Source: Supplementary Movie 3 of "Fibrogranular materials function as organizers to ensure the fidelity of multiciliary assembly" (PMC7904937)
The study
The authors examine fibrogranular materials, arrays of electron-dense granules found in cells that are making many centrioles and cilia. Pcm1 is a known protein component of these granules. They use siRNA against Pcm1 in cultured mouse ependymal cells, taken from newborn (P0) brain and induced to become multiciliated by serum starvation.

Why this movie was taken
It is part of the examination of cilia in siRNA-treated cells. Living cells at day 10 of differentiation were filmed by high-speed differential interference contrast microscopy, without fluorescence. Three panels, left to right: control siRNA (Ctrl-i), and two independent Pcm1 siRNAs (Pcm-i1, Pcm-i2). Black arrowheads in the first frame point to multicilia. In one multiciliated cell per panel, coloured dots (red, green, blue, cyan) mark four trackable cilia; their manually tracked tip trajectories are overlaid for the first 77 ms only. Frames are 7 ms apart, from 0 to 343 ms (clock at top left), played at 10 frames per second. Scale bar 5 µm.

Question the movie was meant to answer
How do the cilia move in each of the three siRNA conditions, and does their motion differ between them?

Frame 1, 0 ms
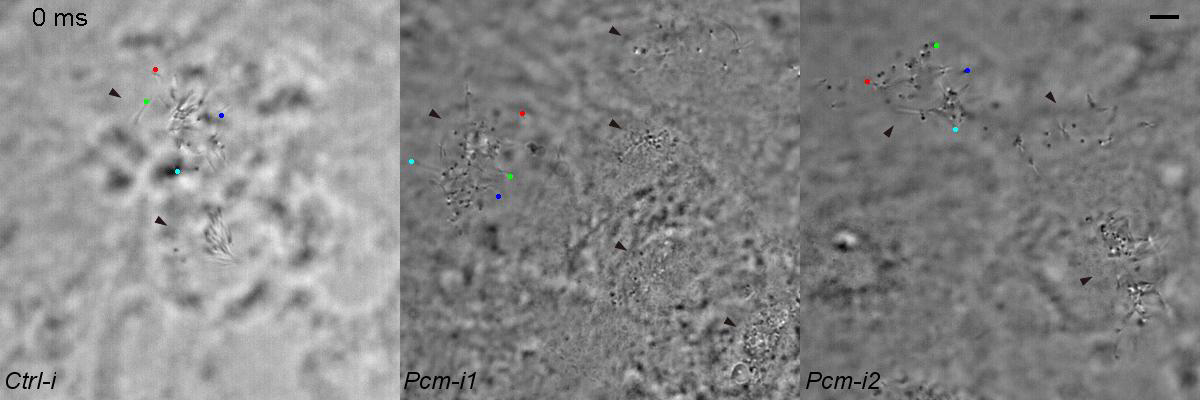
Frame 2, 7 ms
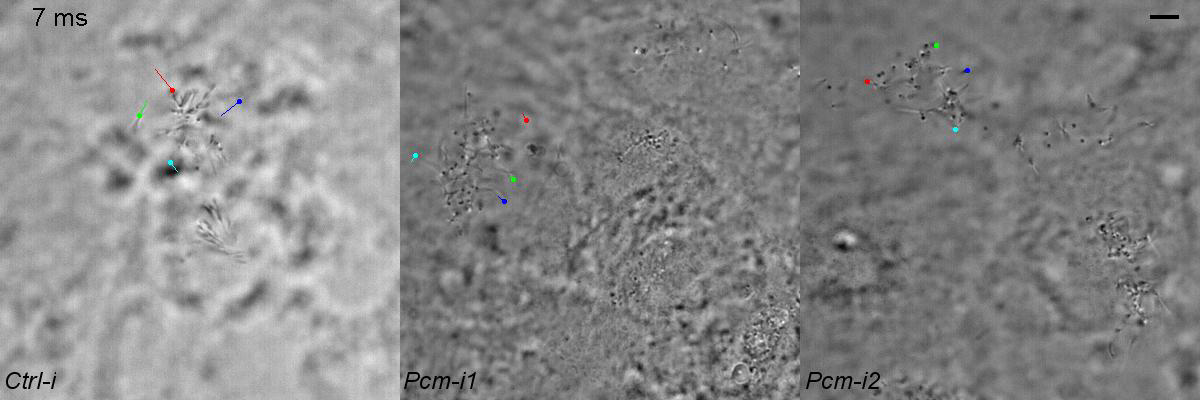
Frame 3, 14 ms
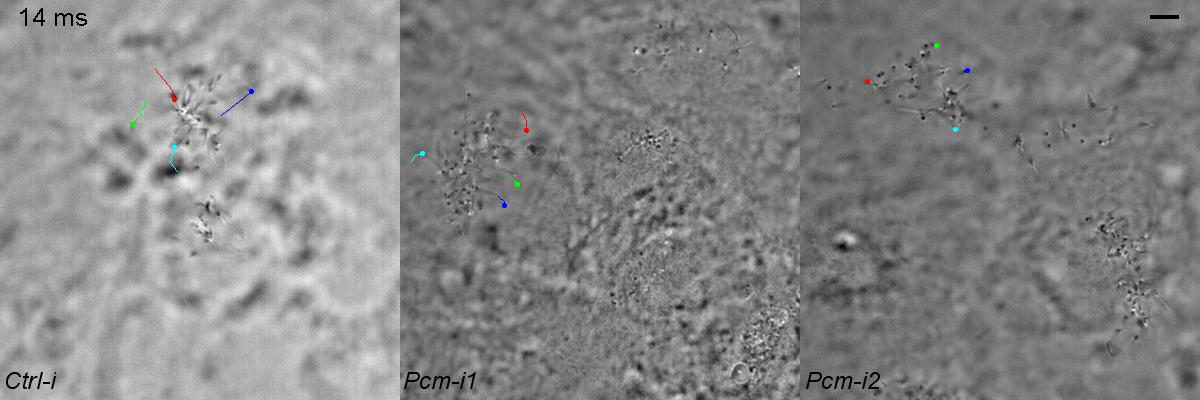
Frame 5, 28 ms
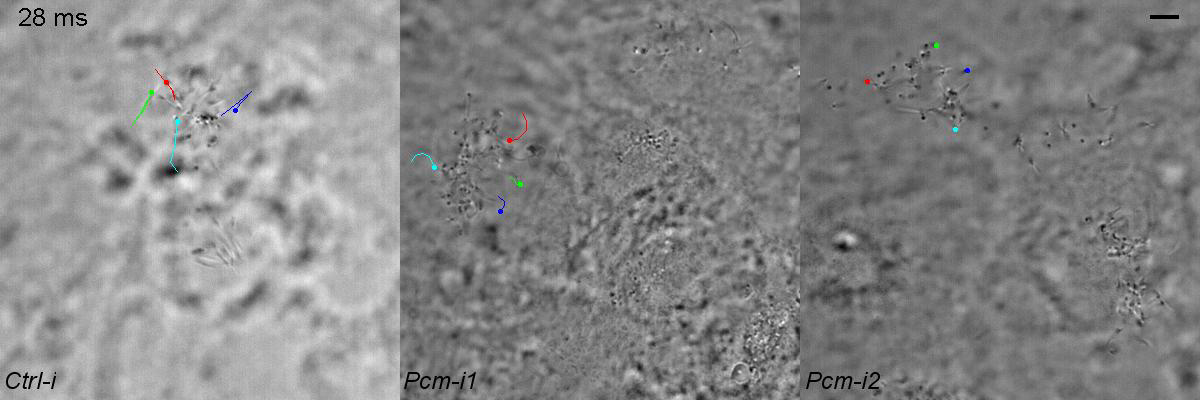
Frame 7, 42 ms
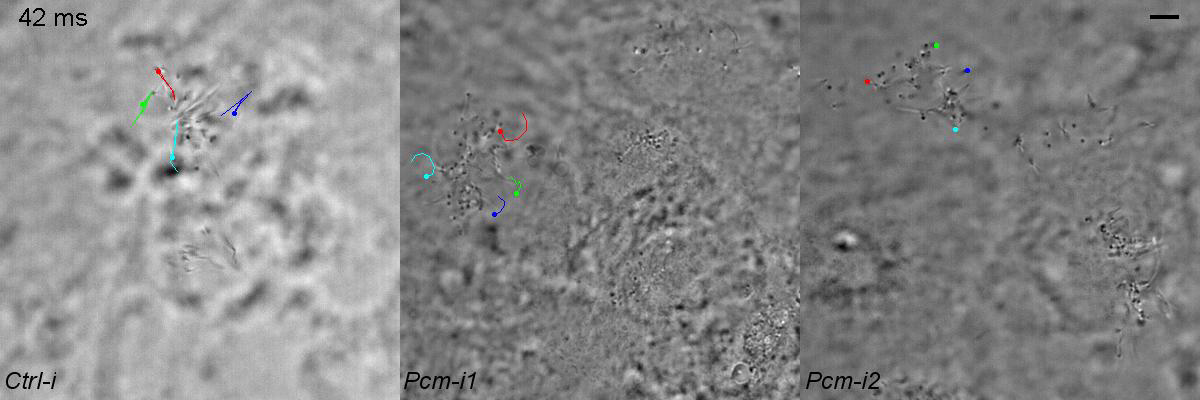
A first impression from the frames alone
Rotating Pcm-i1 cilia seem to stall at one point of the turn. Seen: the cyan-tracked tip covers most of its loop by about 49-56 ms, then barely advances until 77 ms, close to its start. The green-tracked tip lingers on a small stretch at about 14-35 ms and then sweeps on faster. The stalls fall on different sides of the loops. The notes mention slowing and uneven speed but treat the motion as one rotation of 70-75 ms. Inference: dynein activity travelling around the axoneme may hesitate at a defective sector. According to the notes, Pcm1-null cilia can have missing doublets. A stop-go rotor would also lengthen the period without slowing the sweep itself, so the lower frequency might be mostly dwell time. A tilted rotation cone, contact with a neighbour or manual tracking error could look the same.

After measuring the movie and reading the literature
One apparent cilium stall is a tracking error
In one Pcm1-depleted cell, the dot that seems to stall (cyan) is not following its cilium, and the other dot said to linger (green) is simply passing the normal turning point of its swing.

The first reader saw two dots on cilium tips of one Pcm1-depleted cell slow during their loops and suggested that dynein activity hesitates at a damaged sector. The test that idea needs, several turns at higher speed with tomography of the same cilia, cannot be run here. What can be tested is whether the dots follow the cilia.

The dots were placed by hand. Of four tracks, only cyan slows more than 2-3 px of tracking error would explain.

Subtracting the static background reveals the cilia, and masking the overlay lets the cyan shaft be read in the same frames as its dot. They agree in frames 2-3. By frames 5-7 the shaft still points to 234-238 degrees while the dot has run to 211, 171 and 161. Over frames 8-12 the dot creeps one way, 173 to 197, while the shaft swings the other way, 214 to 182. Later cycles show the same sequence 15 frames on; the cilium's image recurs at 105 ms, not at the 11 frames in which the dots close a loop. The cyan stall therefore belongs to the dot. Two cautions: the shaft's bearing does not change measurably between frames 11 and 12, where it nears its own turning point, and its tip is partly hidden under the overlay.

The green dot follows its cilium, within 18 degrees in 12 of 12 frames. The cilium's bearing is close to a plain sine of 14 frames, and the linger starts at a turning point that returns near frames 17, 31 and 45. A beat or tilted cone seen in projection slows there without any defect. Red, the clearest rotator, has no long stall. Blue was not tested cleanly.

The cyan cilium does have a real slow phase, at its upper-left reversal, in two later cycles. Its cause, whether projection, a neighbouring shaft or the motor, is untested.

In Movie 5, zero-length steps occur in 2 of 4 rescued tracks, and 1 of 2 loops inspected by eye also seems to lie off its cilium.

Fig. 3, Supplementary Fig. 3 and the passages read report rotatory and immotile cilia and lower frequency, but no stall. Slow, uncoordinated Pcm1-null ependymal beating and mixed irregular motion in a radial-spoke mutant are published. What remains is a correction: one of the four loops drawn for the Pcm-i1 cell in Fig. 3e probably does not follow its cilium. The paper's conclusion, scored over many cells, is not tested by this.

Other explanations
(1) Tilted cone or flattened beat in projection: likely contributor to the recurring slow phases of cyan and green (about 80%); not an account of the cyan dot leaving its shaft. (2) Random hand error alone: enough for green, blue and red noise, not for the cyan run of 0.34. (3) Dynein hesitation at a defective sector: about 4%. For: the cyan tip's real slow phase returns at one place in 2 complete later cycles. Against: it is a reversal point, not the dot's stall point; green fits a plain sine; red has no stall; no axoneme data for these cilia. Needed test (500 fps, five turns, tomography) cannot be run here. (4) Neighbour contact at cyan's upper-left turning point: about 10%, not excluded. (5) Lower frequency from dwell alone: not properly tested. The cyan tip moves up to 8.5 px/frame against 14-28 px for the largest control dot steps, which suggests a slower sweep too, but control dots are also hand tracks.

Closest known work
Nearest opened: PMC7904937 (source; passages, Fig. 3, Fig. S3): same cilia, rotatory/immotile beat, no within-turn speed. PMC9998092 (passages): Pcm1-/- ependymal cilia beat slowly and without coordination and lack doublets; no within-turn stall in passages read. PMC7147805 (passages): Rsph4a KO ependymal cilia show irregular motion including rotation and wavy motion. PMC8490363 (passages): Wdr47-/- ependymal cilia rotate, same 56 ms display. PMC12517402 (search abstract only, not opened): fast and slow strokes in Tetrahymena tips. Left as new: only that one displayed loop does not follow its cilium, a correction rather than a biological finding.

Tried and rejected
Uniform-rotation noise simulation. Frozen or duplicate frames 13-50: none. Automatic tip finder: failed in many frames. Masked lag correlation of frames 1-12: broad, no single sharp lag. Lower-corridor test: too few unmasked pixels. Red frames 4-7 could not be matched (shaft hidden among neighbours, dot over the base). My earlier statement that the cyan shaft keeps moving throughout frames 10-12 is withdrawn for the 11-12 step.

